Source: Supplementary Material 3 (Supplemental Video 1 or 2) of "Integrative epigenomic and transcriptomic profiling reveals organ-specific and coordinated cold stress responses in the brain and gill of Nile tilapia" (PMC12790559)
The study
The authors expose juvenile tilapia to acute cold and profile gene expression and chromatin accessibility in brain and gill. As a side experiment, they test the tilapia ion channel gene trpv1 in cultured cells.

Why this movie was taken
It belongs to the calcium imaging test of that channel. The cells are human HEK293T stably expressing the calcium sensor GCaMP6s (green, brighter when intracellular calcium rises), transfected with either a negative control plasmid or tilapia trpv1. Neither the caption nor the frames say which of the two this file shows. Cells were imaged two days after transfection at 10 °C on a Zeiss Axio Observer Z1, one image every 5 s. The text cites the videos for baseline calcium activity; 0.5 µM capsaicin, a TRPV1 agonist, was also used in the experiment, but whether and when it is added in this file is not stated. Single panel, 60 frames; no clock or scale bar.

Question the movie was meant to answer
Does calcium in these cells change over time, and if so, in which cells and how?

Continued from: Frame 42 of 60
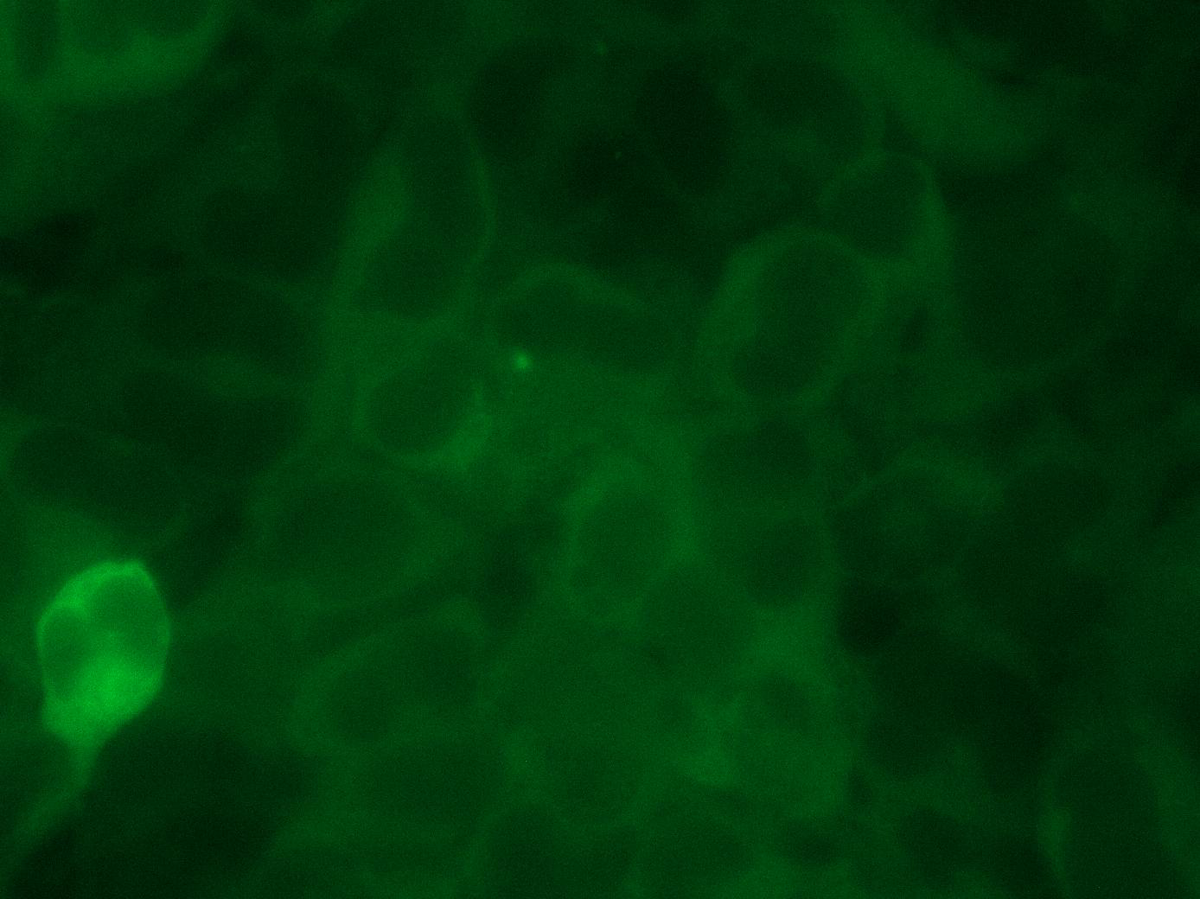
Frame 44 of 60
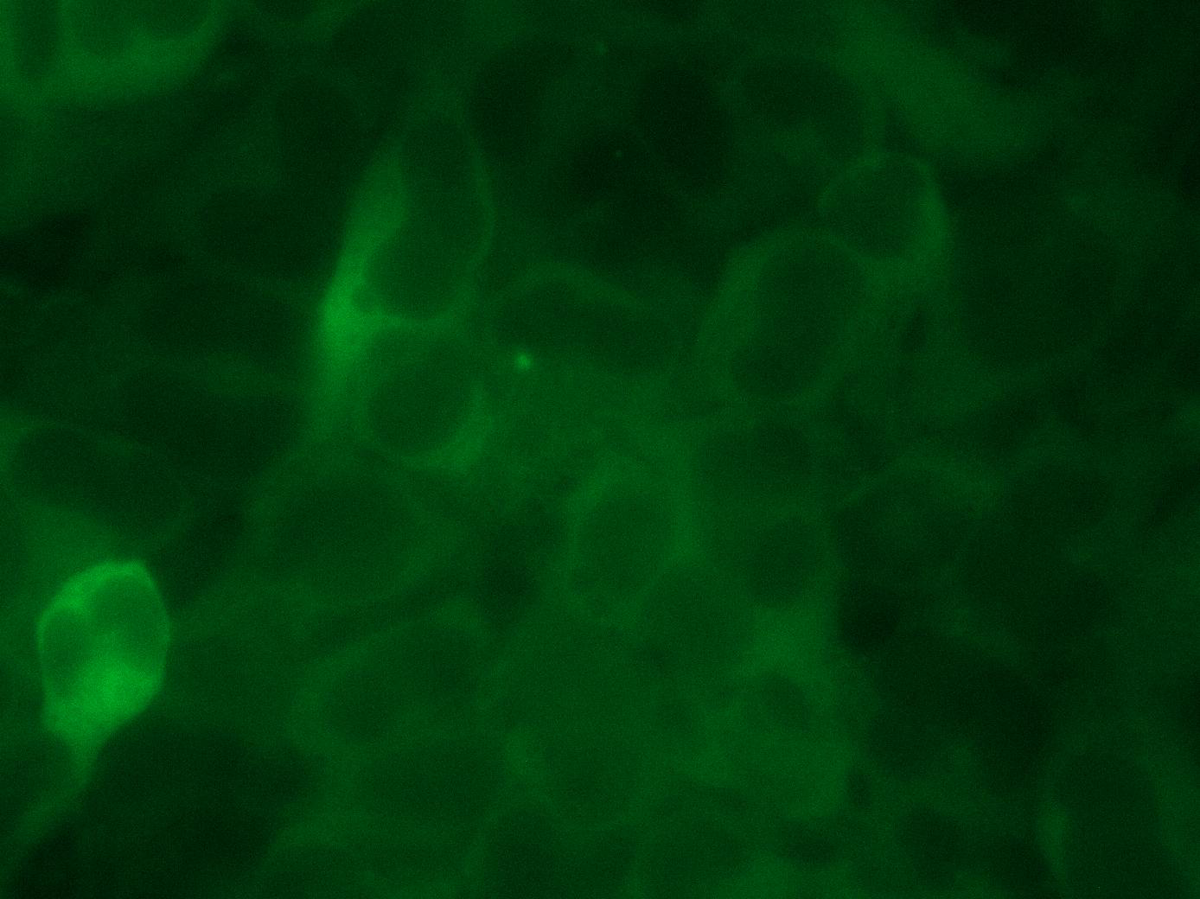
A second HEK293T cell has begun a large calcium rise. Nothing changes during the first 5 s, then GCaMP6s brightens abruptly in the cytoplasm flanking an elongated nucleus in the upper layer. The signal is strongest at the nucleus's lower end, tapers in both directions along that side and follows the thin rim beneath it. The opposite rim and nuclear area show little change, so, as in the first cell, calcium appears to start on one side. Thicker cytoplasm there could exaggerate this asymmetry. The size of the jump makes refocusing an unlikely main cause.

ER release or local entry could start this rise. This is the cell that lifted weakly soon after the first cell flooded, so it was already excitable, perhaps with ER channels or entry pathways closer to threshold. The large rise comes about 140 s after the first cell's, and the cells between them show no travelling wave, so sporadic activation is likelier than direct relay, though a diffusing messenger such as ATP remains possible. The first cell is still slowly clearing calcium. Two strong responders among many quiet cells could reflect patchy Trpv1 expression or the cells' own signalling, so the plasmid remains unresolved.

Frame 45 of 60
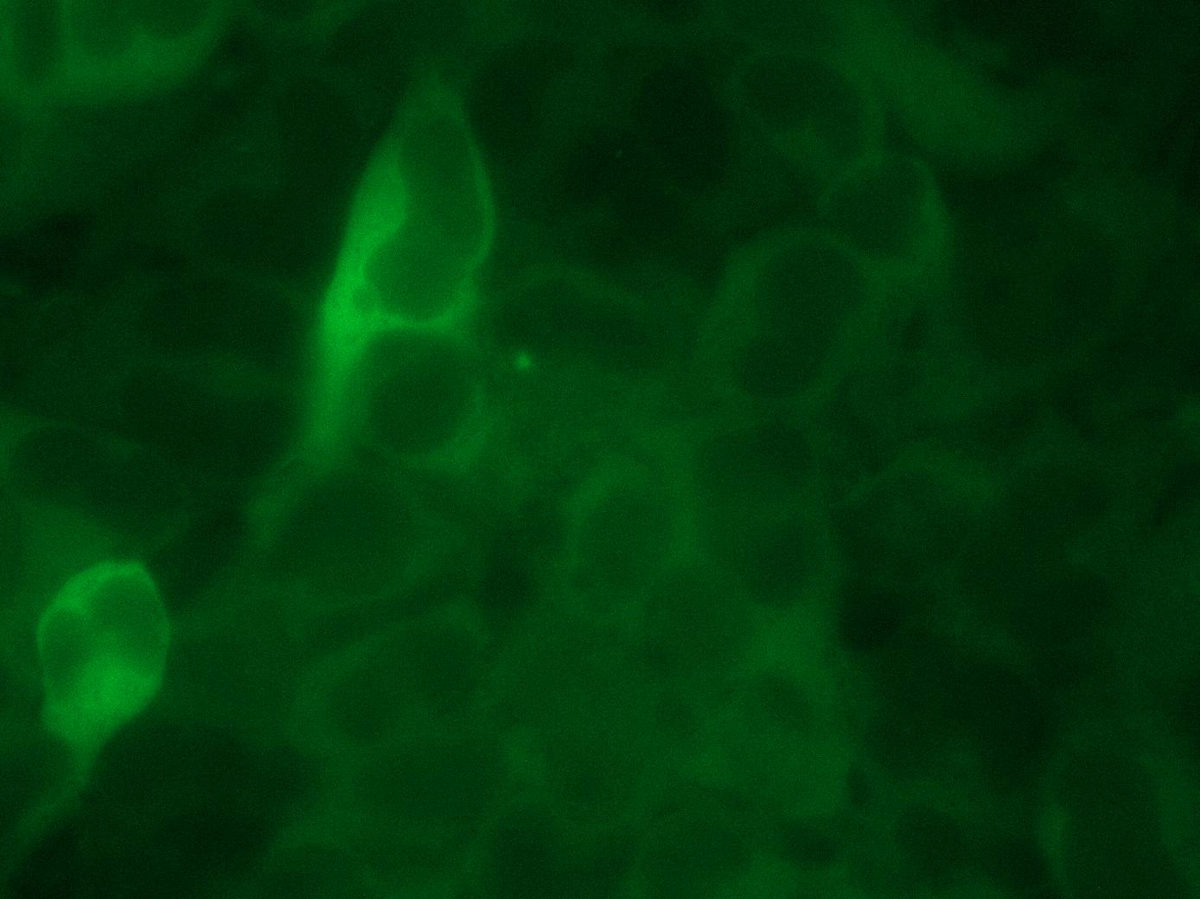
The second HEK293T cell has gone from a one-sided calcium rise to a whole-cell flood within 5 s, following the same sequence as the first. GCaMP6s now lights the previously quiet rim on the far side of the nucleus, the cell's upper tip and a tapering process at its lower end. The starting region beside the nucleus also brightens further and remains the strongest, so calcium is still being added as it spreads. The nuclear area brightens only modestly.

This repeated local start, then rapid filling, fits regenerative ER release, probably through IP3 receptors, though entry through Trpv1 or other membrane channels could start or feed it.

The cell curled around the lower end shows no matching rise in its own cytoplasm, so calcium has not visibly crossed even this close border. The lit process points toward the first cell, but that cell keeps dimming slightly, with no renewed surge to suggest signalling back to it.

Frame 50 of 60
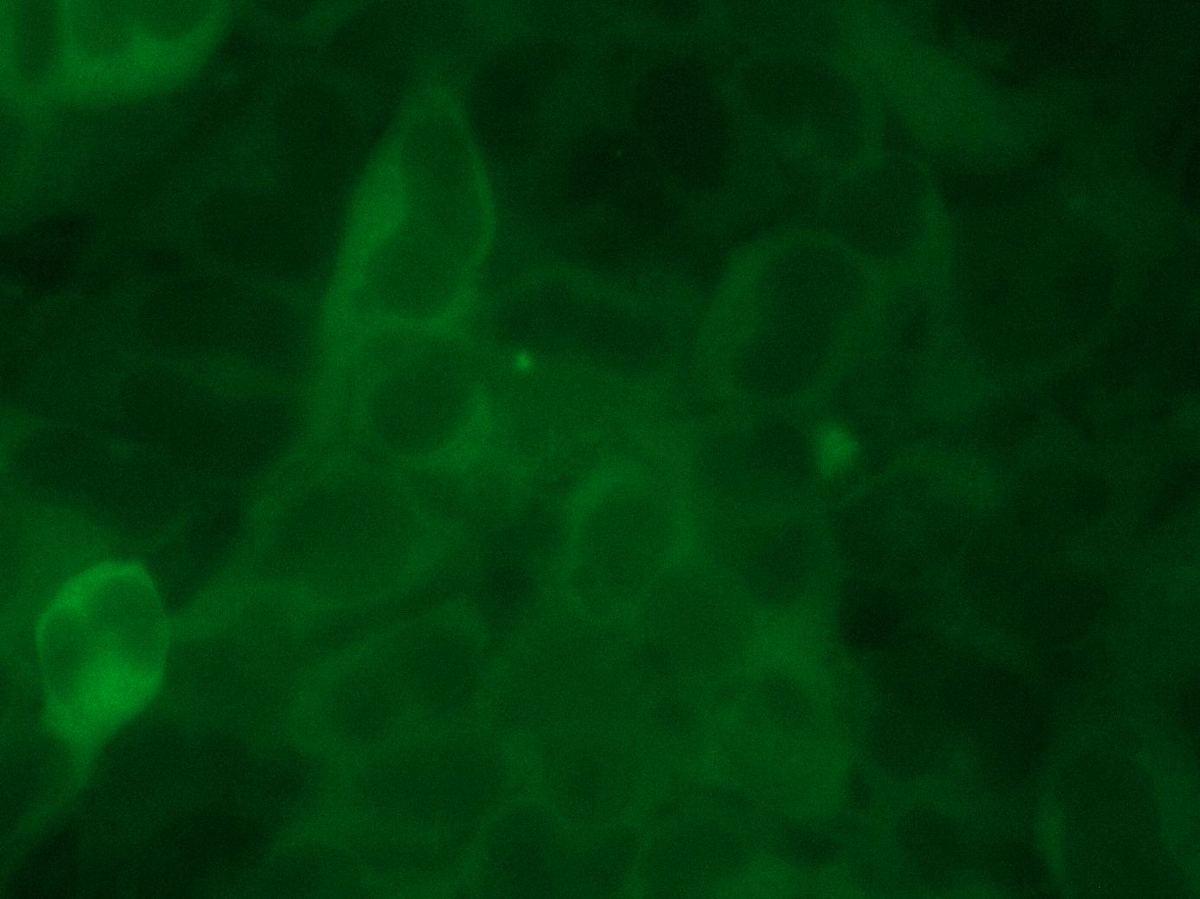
The second HEK293T cell ends its calcium flood quickly. For about 5 s GCaMP6s keeps brightening at the far rim and upper tip while the starting flank already dims, so calcium is still evening out as supply stops. The whole cell then falls steeply, losing half of its gain about 13 s after its peak, and by 25 s is only modestly above the surrounding layer. Release or entry has probably shut off, letting ER and plasma membrane pumps take over.

The first cell needed about 105 s to lose half of its gain, in the same cold and with the same sensor. Cold and slow sensor unbinding alone therefore cannot explain its slowness; continued supply or weaker clearance in that cell is likelier. A brief transient fits ER release, but does not exclude channel entry.

A compact patch, much smaller than a cell, appears abruptly about 15 s in at the central cluster's border and is still bright at the end. It could be a local calcium rise or a bleb. In the last 5–10 s, the tip of a cell lying between the two responders brightens where it touches the first, without changing outline. A small calcium rise is likely, some 25 s after the second cell's flood, but relay is not established. The edge cytoplasm around paired nuclei, slowly brightening since early on, climbs further and now clearly exceeds the layer.

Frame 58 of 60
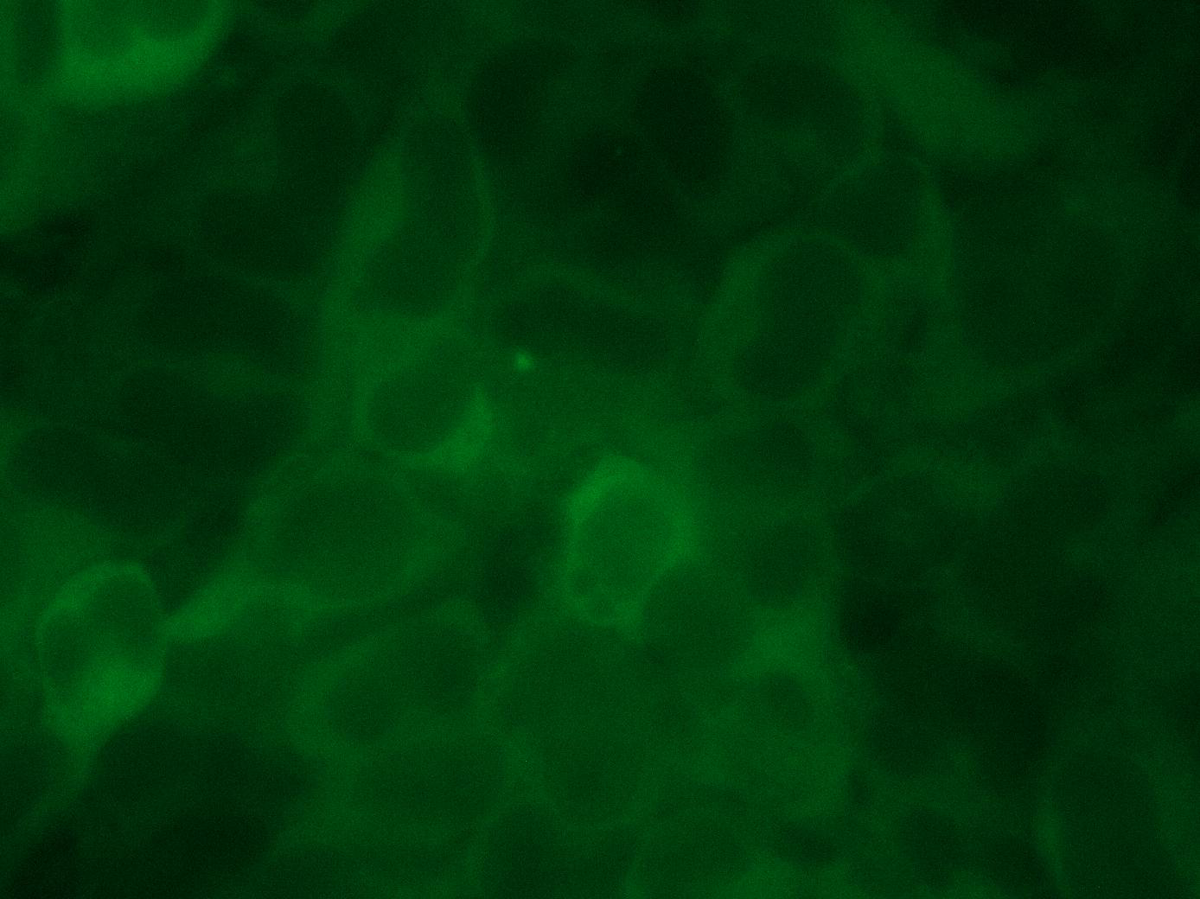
A third HEK293T cell, in the central cluster, is raising its calcium, but in steps and more gradually than the first two. GCaMP6s lifts slightly about 10–15 s into the interval, slips back, then climbs over about 15 s, with the cap on one side of its nucleus leading and the rim and nuclear area following. It eases a little in the last 5 s. The nearby speck barely changes and the outline holds, so refocusing is unlikely. Small repeated ER releases, each adding to the last, could produce this, as could fluctuating entry.

Another slow responder now stands out: the cytoplasm around paired nuclei at the field's edge, which has been climbing since about 70 s, peaks about 15 s in and dips slightly. Without any sudden flood it is about as bright as the third cell, so its calcium has probably crept up over some three minutes, though slight shifts of its nuclei allow a focus contribution.

The tip touching the first cell brightens in two pulses, the second larger, without moving, and a crescent in the cell just below the second gains weakly. This clustering makes a diffusing messenger such as ATP somewhat more plausible.

The first cell now dims markedly, about 210 s after onset, so pumps probably face little remaining supply; the second is nearly back to baseline. The compact patch largely fades within 10 s. Most cells stay quiet, and the plasmid remains unknown.

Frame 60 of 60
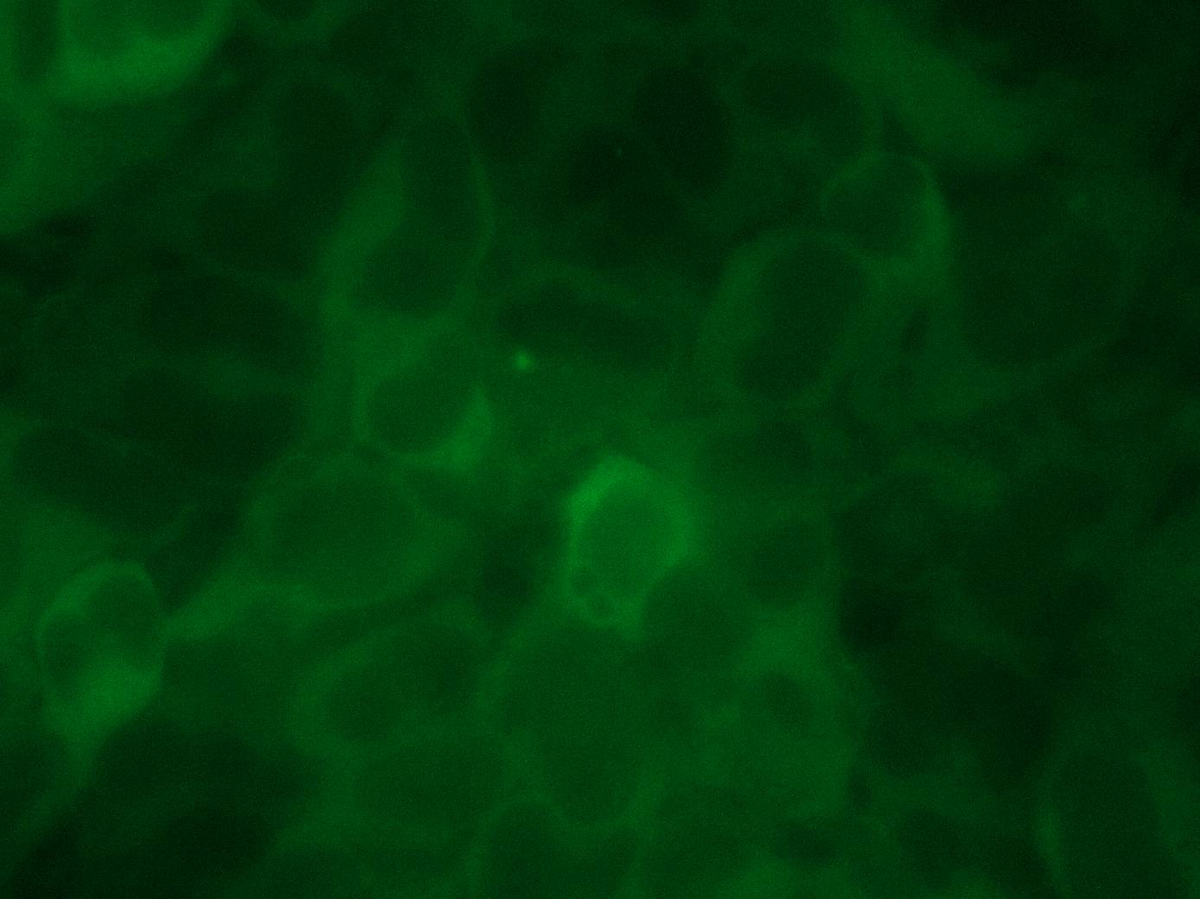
The third HEK293T cell has resumed its calcium rise after a brief pause. GCaMP6s barely changes for 5 s, then brightens in the final step, in the cap, around the rim and over the nuclear area, while the nearby speck stays similar. A renewed burst of ER release or additional entry could supply this step, and its peak may lie beyond the movie.

The first cell dims slightly further, and the tip touching it loses much of its second pulse, so that weaker signal was temporary. The rounded cell in the upper layer brightens around its rim, as it did at about 215 s, with its outline in place, so a second small calcium rise is likelier than refocusing. The cytoplasm around paired nuclei at the edge eases but stays well above its starting level.

Over about 5 min, then, calcium does change, but in a few cells at separate times: one prolonged response, one brief, one stepwise and one slow climb, with weak pulses in several others. Most cells stay quiet. This is sporadic activity, and nothing in this file alone assigns it to Trpv1.

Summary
Resting HEK293T cells keep cytosolic calcium low with pumps in the plasma membrane and ER. Calcium rises when channels let it in from the medium or out of the ER, and GCaMP6s brightens as it binds. Most cells here stay quiet for the whole 295 s.

At 75 s, one cell raises calcium in a single corner of its cytoplasm. By 80 s the rise has filled the cell, and by 85 s it is nearly even. Calcium peaks at 95–100 s, takes about 105 s to lose half of its gain and approaches its starting level by the end. A second cell lifts weakly at about 90 s; at 215 s it starts a large rise on one side of its nucleus, fills by 220 s and loses half of its gain in about 13 s. A third climbs in steps from about 255 s and is still rising at 295 s. A fourth area, cytoplasm around paired nuclei at the field's edge, brightens slowly from about 70 s to a peak near 260 s.

The local starts and rapid filling fit regenerative ER release, probably through IP3 receptors, but entry through Trpv1 or other channels is not excluded. The first two cells recover with their shape intact, so gross rupture is unlikely.

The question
Yes, calcium changes over time, but in a few cells at separate times. Frames 16–18 show the first cell's local start and flood, and frames 20–60 its peak and slow recovery. Frames 44–50 show the second cell's brief transient, frames 52–60 the third cell's stepwise rise, and frames 14–53 the slow climb at the edge. Weak pulses elsewhere keep their outlines, so many are probably small calcium rises, though focus could contribute.

The movie answers the question clearly for the first three cells and less surely for the rest. GCaMP6s intensity gives relative changes, not concentrations, and the general brightness of the layer drifts upward. Nothing in this file shows an abrupt, field-wide response. The companion file from the same experiment does: after a sudden change of the whole field at 50 s, single cells flood from about 70 s and essentially the entire field brightens within about 30 s. If one file is Trpv1 and the other the control, this sparse one looks more like the control, but neither is labelled, and capsaicin addition rather than the plasmid could separate them.

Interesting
1. The first cell takes about eight times longer than the second to lose half of its gain, in the same bath with the same sensor. Calcium supply or clearance probably differs between cells. I am confident of the difference, but not its cause. Entry need not explain it: stimulated HEK293 cells without STIM1 and STIM2 can show plateaus with membrane calcium fluxes blocked, and modelling attributes much of the variety to differing phospholipase C activity (PMC12341962). Removing external calcium, blocking store-operated entry, or tagging Trpv1 to compare its level with duration would test this.

2. Both floods start on one side of the nucleus and take 5–10 s to fill the cell. A local ER release site or channel cluster could act as the trigger. The asymmetry is clear in the first cell; uneven cytoplasmic thickness could contribute in the second. Faster confocal imaging with an ER calcium sensor, with and without IP3 receptor block, would separate release from entry.

3. Weak rises follow floods: the second cell lifts about 15 s after the first cell's onset, and a cell lying between the two pulses from about 25 s after the second floods. A messenger such as ATP could spread from responders, but my confidence is low because the events are few and other weak rises have no flooding neighbour. Apyrase or P2Y receptor blockers, plus a test of spatial clustering across many fields, would check this.

